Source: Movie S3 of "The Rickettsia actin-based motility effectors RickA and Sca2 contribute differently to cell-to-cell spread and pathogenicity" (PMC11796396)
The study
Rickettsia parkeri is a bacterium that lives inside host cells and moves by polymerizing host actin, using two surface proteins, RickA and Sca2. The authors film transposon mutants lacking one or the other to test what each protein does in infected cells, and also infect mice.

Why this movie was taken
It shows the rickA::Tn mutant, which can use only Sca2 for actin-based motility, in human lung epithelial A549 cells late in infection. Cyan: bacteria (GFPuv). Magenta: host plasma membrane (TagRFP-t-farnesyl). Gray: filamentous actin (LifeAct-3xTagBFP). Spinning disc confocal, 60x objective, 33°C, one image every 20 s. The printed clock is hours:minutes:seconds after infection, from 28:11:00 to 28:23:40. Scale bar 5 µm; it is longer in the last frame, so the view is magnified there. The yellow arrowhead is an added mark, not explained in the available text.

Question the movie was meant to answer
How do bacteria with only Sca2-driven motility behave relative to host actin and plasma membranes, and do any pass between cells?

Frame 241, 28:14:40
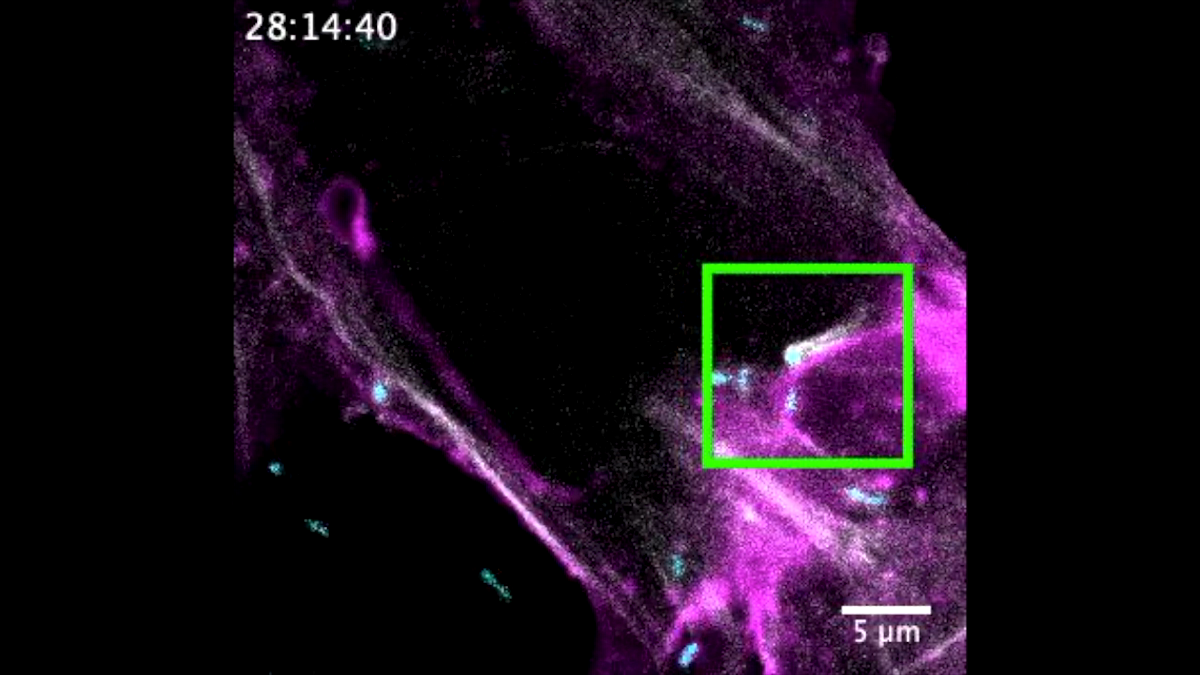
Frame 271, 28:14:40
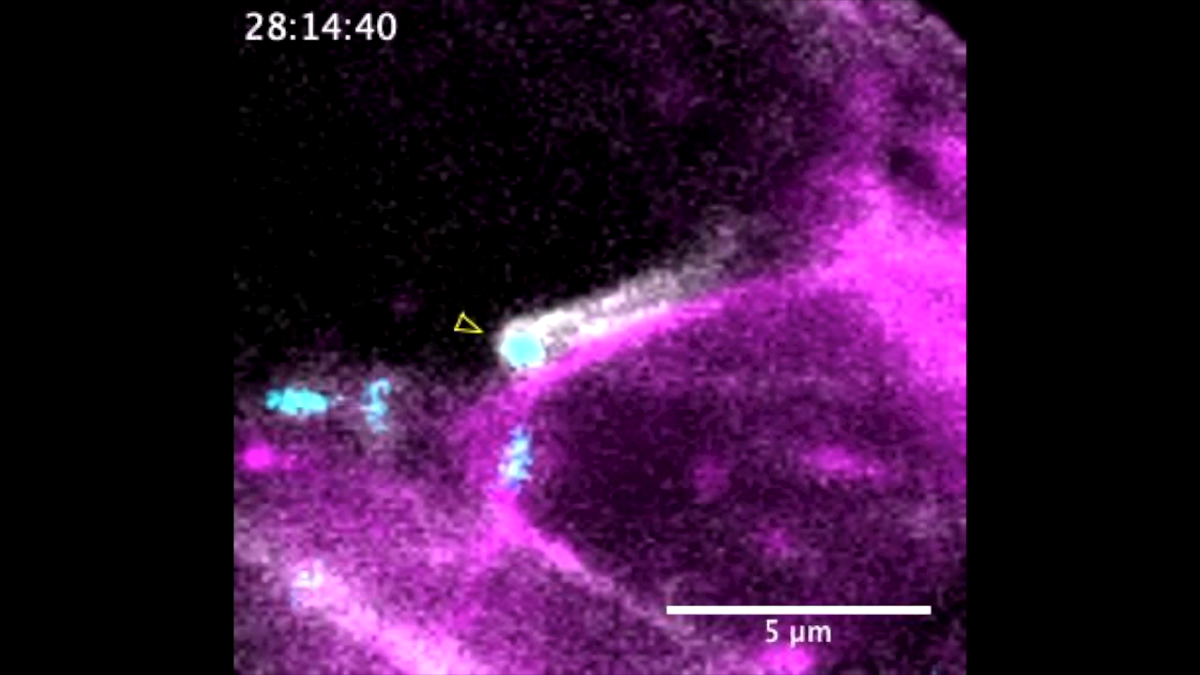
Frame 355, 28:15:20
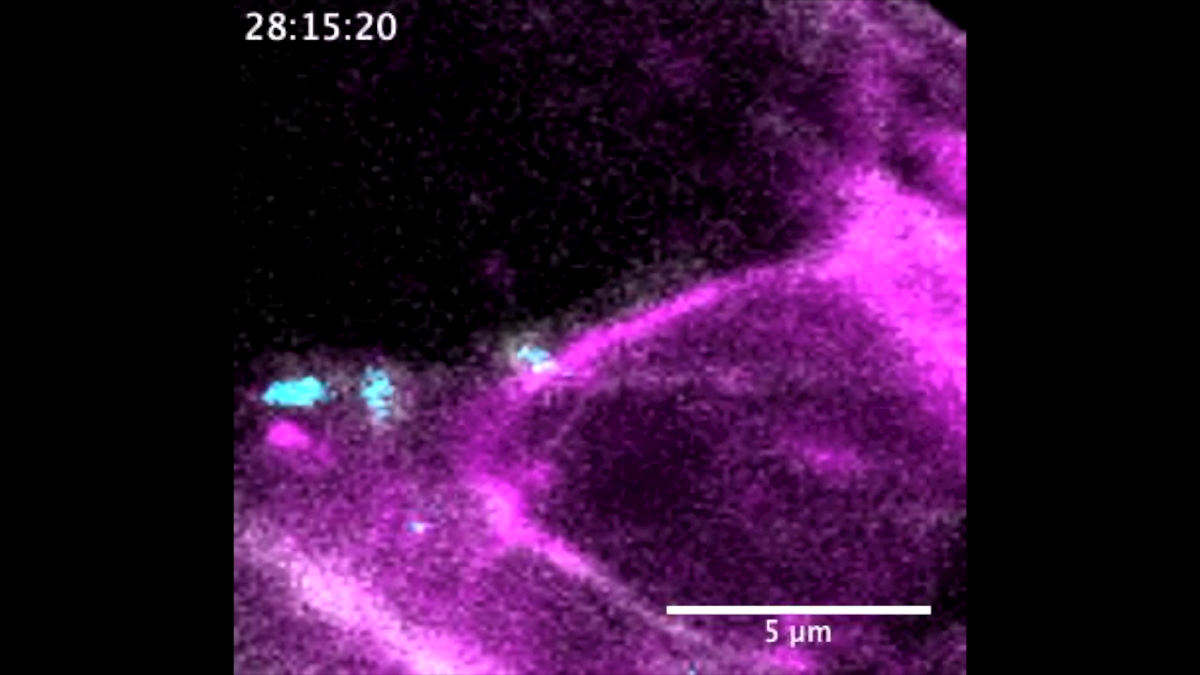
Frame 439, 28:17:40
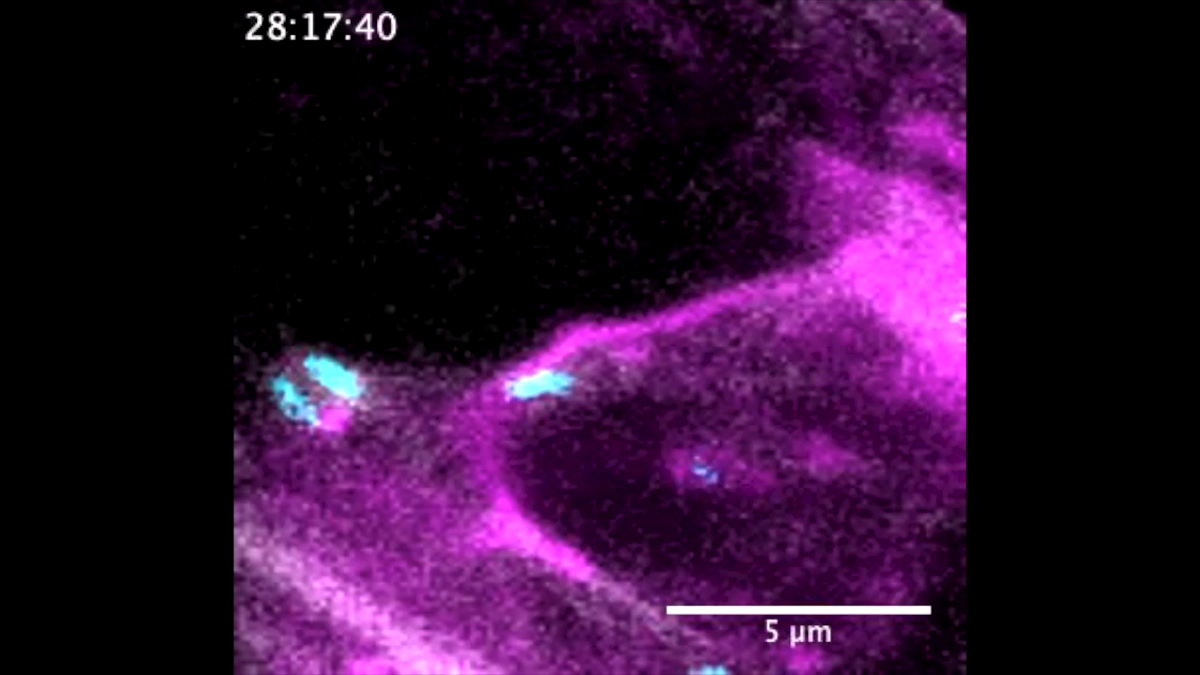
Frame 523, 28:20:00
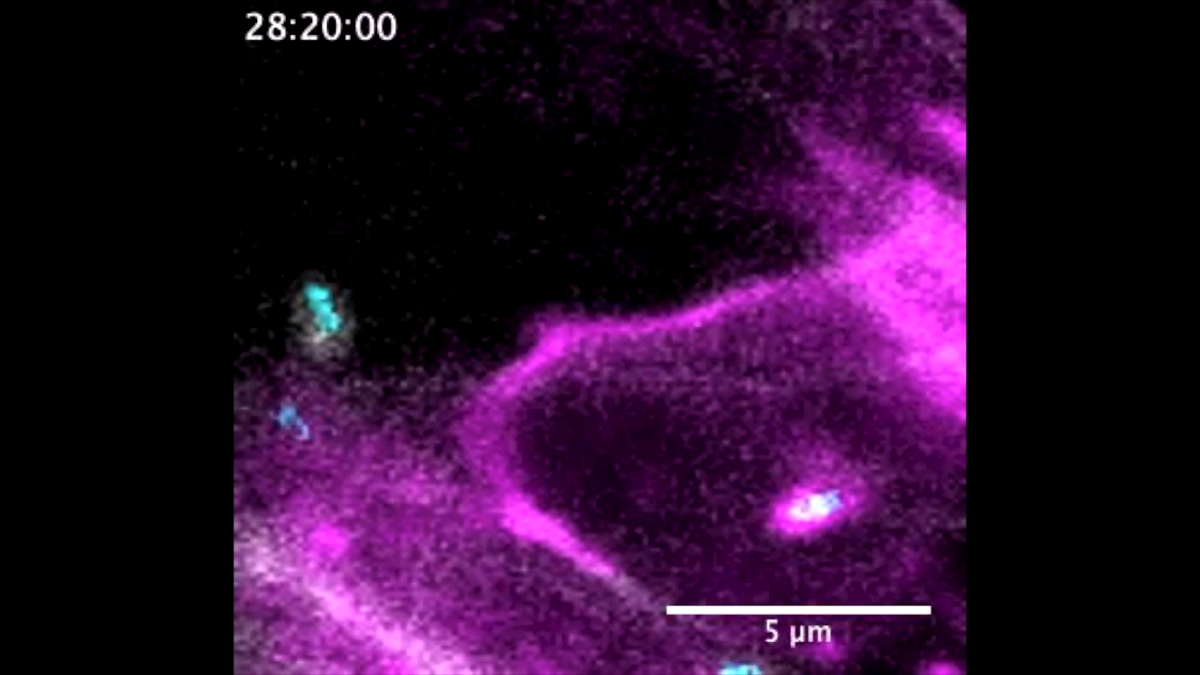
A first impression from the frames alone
Tail-free entry through a very short membrane invagination, after Sca2-driven delivery to the border. Seen: the lead bacterium arrives by actin tail, loses the tail by 28:15:20 while touching the border, and is gone from there at 28:15:40. A dimmer farnesyl-wrapped GFPuv signal then lies roughly 1.7 µm inside the recipient and seems joined to the border. By 28:16:20 no link is visible. Known: R. parkeri protrusions are reported to be short and tail-free, and spread without RickA has been reported. Inference: Sca2 brings the bacterium to the membrane but is not visibly pushing during passage, so recipient uptake or membrane tension could supply the force. The weak point is identity, because a haloless resident bacterium was within a few micrometres and out of view in the decisive 20 s gap.

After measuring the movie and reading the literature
Sca2 bacterium loses actin tail, then enters neighbour
In one filmed event, a bacterium driven by Sca2 reached the edge of its host cell, lost its actin tail and stalled, and 20 s later a membrane-wrapped bacterium, most likely the same one, lay about one micrometre inside the neighbouring cell; the authors print this event as their Figure 3.

What cannot be tested comes first: the passage falls in a 20 s gap, apparently in a single plane, and nothing perturbs force or uptake. The claim rests on 1 event in 1 movie.

The event is real. In the rickA::Tn mutant, which can move only with Sca2, one bacterium runs along the cell border on a bright actin tail until 28:14:40. It then stalls, moving less than 0.3 µm in 40 s, while the actin signal behind it falls from 206 to 140 to 79, close to the later border level. Some actin stays around it: its ring still reads 105. At 28:15:40 the contact site is empty and a dimmer bacterium lies 1.8 µm away, about 1.15 µm inside the border, in a membrane lobe that looks joined to it. By 28:16:20 it is about 2.4 µm deep without a comet tail. Loss of the link is only a fall in contrast, and the authors still mark a protrusion at 28:17:20.

Identity is the weak point. The resident bacterium is out of view at 28:15:20 and 28:15:40, and a third dim signal appears below the border, then at it at 28:16:00. Because this third signal is already there together with the lead at 28:15:20, it is probably another bacterium, but links between such frames are guesses. Brightness favours the lead: the wrapped body (41-61k) resembles the lead (39-114k) more than the resident (123-246k), although focus matters. I put transfer of the lead at 0.82.

The three other movies show the RickA mode and serve only as contrast. Tails remain in the protrusions of Movie S1 (8 of 8 sampled frames) and faintly in S4.

The source paper contains the finding. Figure 3 prints this bacterium with asterisks and arrows. The text says that Sca2-driven bacteria reach the membrane, become immotile briefly and enter short protrusions, engulfed in 10 of 10 cases. Figures 4 and S1 plot length and duration. The Discussion contrasts RickA and names Sca4-mediated relief of intercellular tension, citing earlier wild-type work that I could not open.

What is left is the inference that the recipient or membrane tension supplies the force. It fits tail loss before entry, but a brief tail, residual actin or an out-of-plane tail fits as well. Observation confirmed; force source untested; already in the source paper, so low interest.

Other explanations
1. The resident (or another bacterium) became the wrapped signal and the lead left in the donor or out of plane: 0.13. For: resident missing at 28:15:20 and 28:15:40; a signal at 479,420 at 28:16:00, 1.6 µm from the last lead position. Against: that third signal probably coexists with the lead at 28:15:20 (422,520), and a bright resident-like rod returns at 28:16:20.
2. A short-lived or out-of-plane tail, or remaining halo actin, pushes during the gap: 0.3, compatible with the main reading. For: 1.8 µm step in one interval; ring 105 at 28:15:20. Against: tail corridor already at its later level, no comet afterwards. Bears on force, not transfer.
3. Display artefact or repeated frames: below 0.03. Repeats are regular, steps large, and the figure's separate channels agree.
4. Unrelated pre-existing vesicle: below 0.05. The older membrane spot is separate from the protrusion in Fig 3.

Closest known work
Nearest opened: PMC11796396, the source itself: same event and reading, 10 events, quantified. Left as new: only a numerical order of tail loss and entry in this one event, which its text already states in words.
Lamason et al. 2016 (its reference 16), not read: PMC5097866, an id tried from memory, was reported as not in the open collection. As cited by the source: wild-type R. parkeri cease motility, enter short protrusions and are engulfed, Sca4 lowering tension. Differs in using wild type.
PMC3728924 (passages opened): review of protrusion and engulfment steps; no live RickA/Sca2 comparison in the passages read.
PMC9237051 (passages opened): protrusion, then double-membrane vacuole; tests Pat1.
PMC5964526, PMC6974566: abstracts only, not opened.

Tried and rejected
Corrected on rechecking: my first draft said no extra bacterium appears near the site; a more sensitive detection finds one, so the probability was lowered from 0.9 to 0.82 and the before/after count withdrawn as proof. Automatic brightest-red border search gave a false 0.28 µm depth at 28:15:40 (it locked onto the body's own membrane); replaced by a fitted outer border, 1.15 µm. The neck test is inconclusive. The tail measure finds the visible tail in this movie (206 at 28:14:40); S1 tails were judged by eye. Searches for an independent Rickettsia report gave nothing closer.

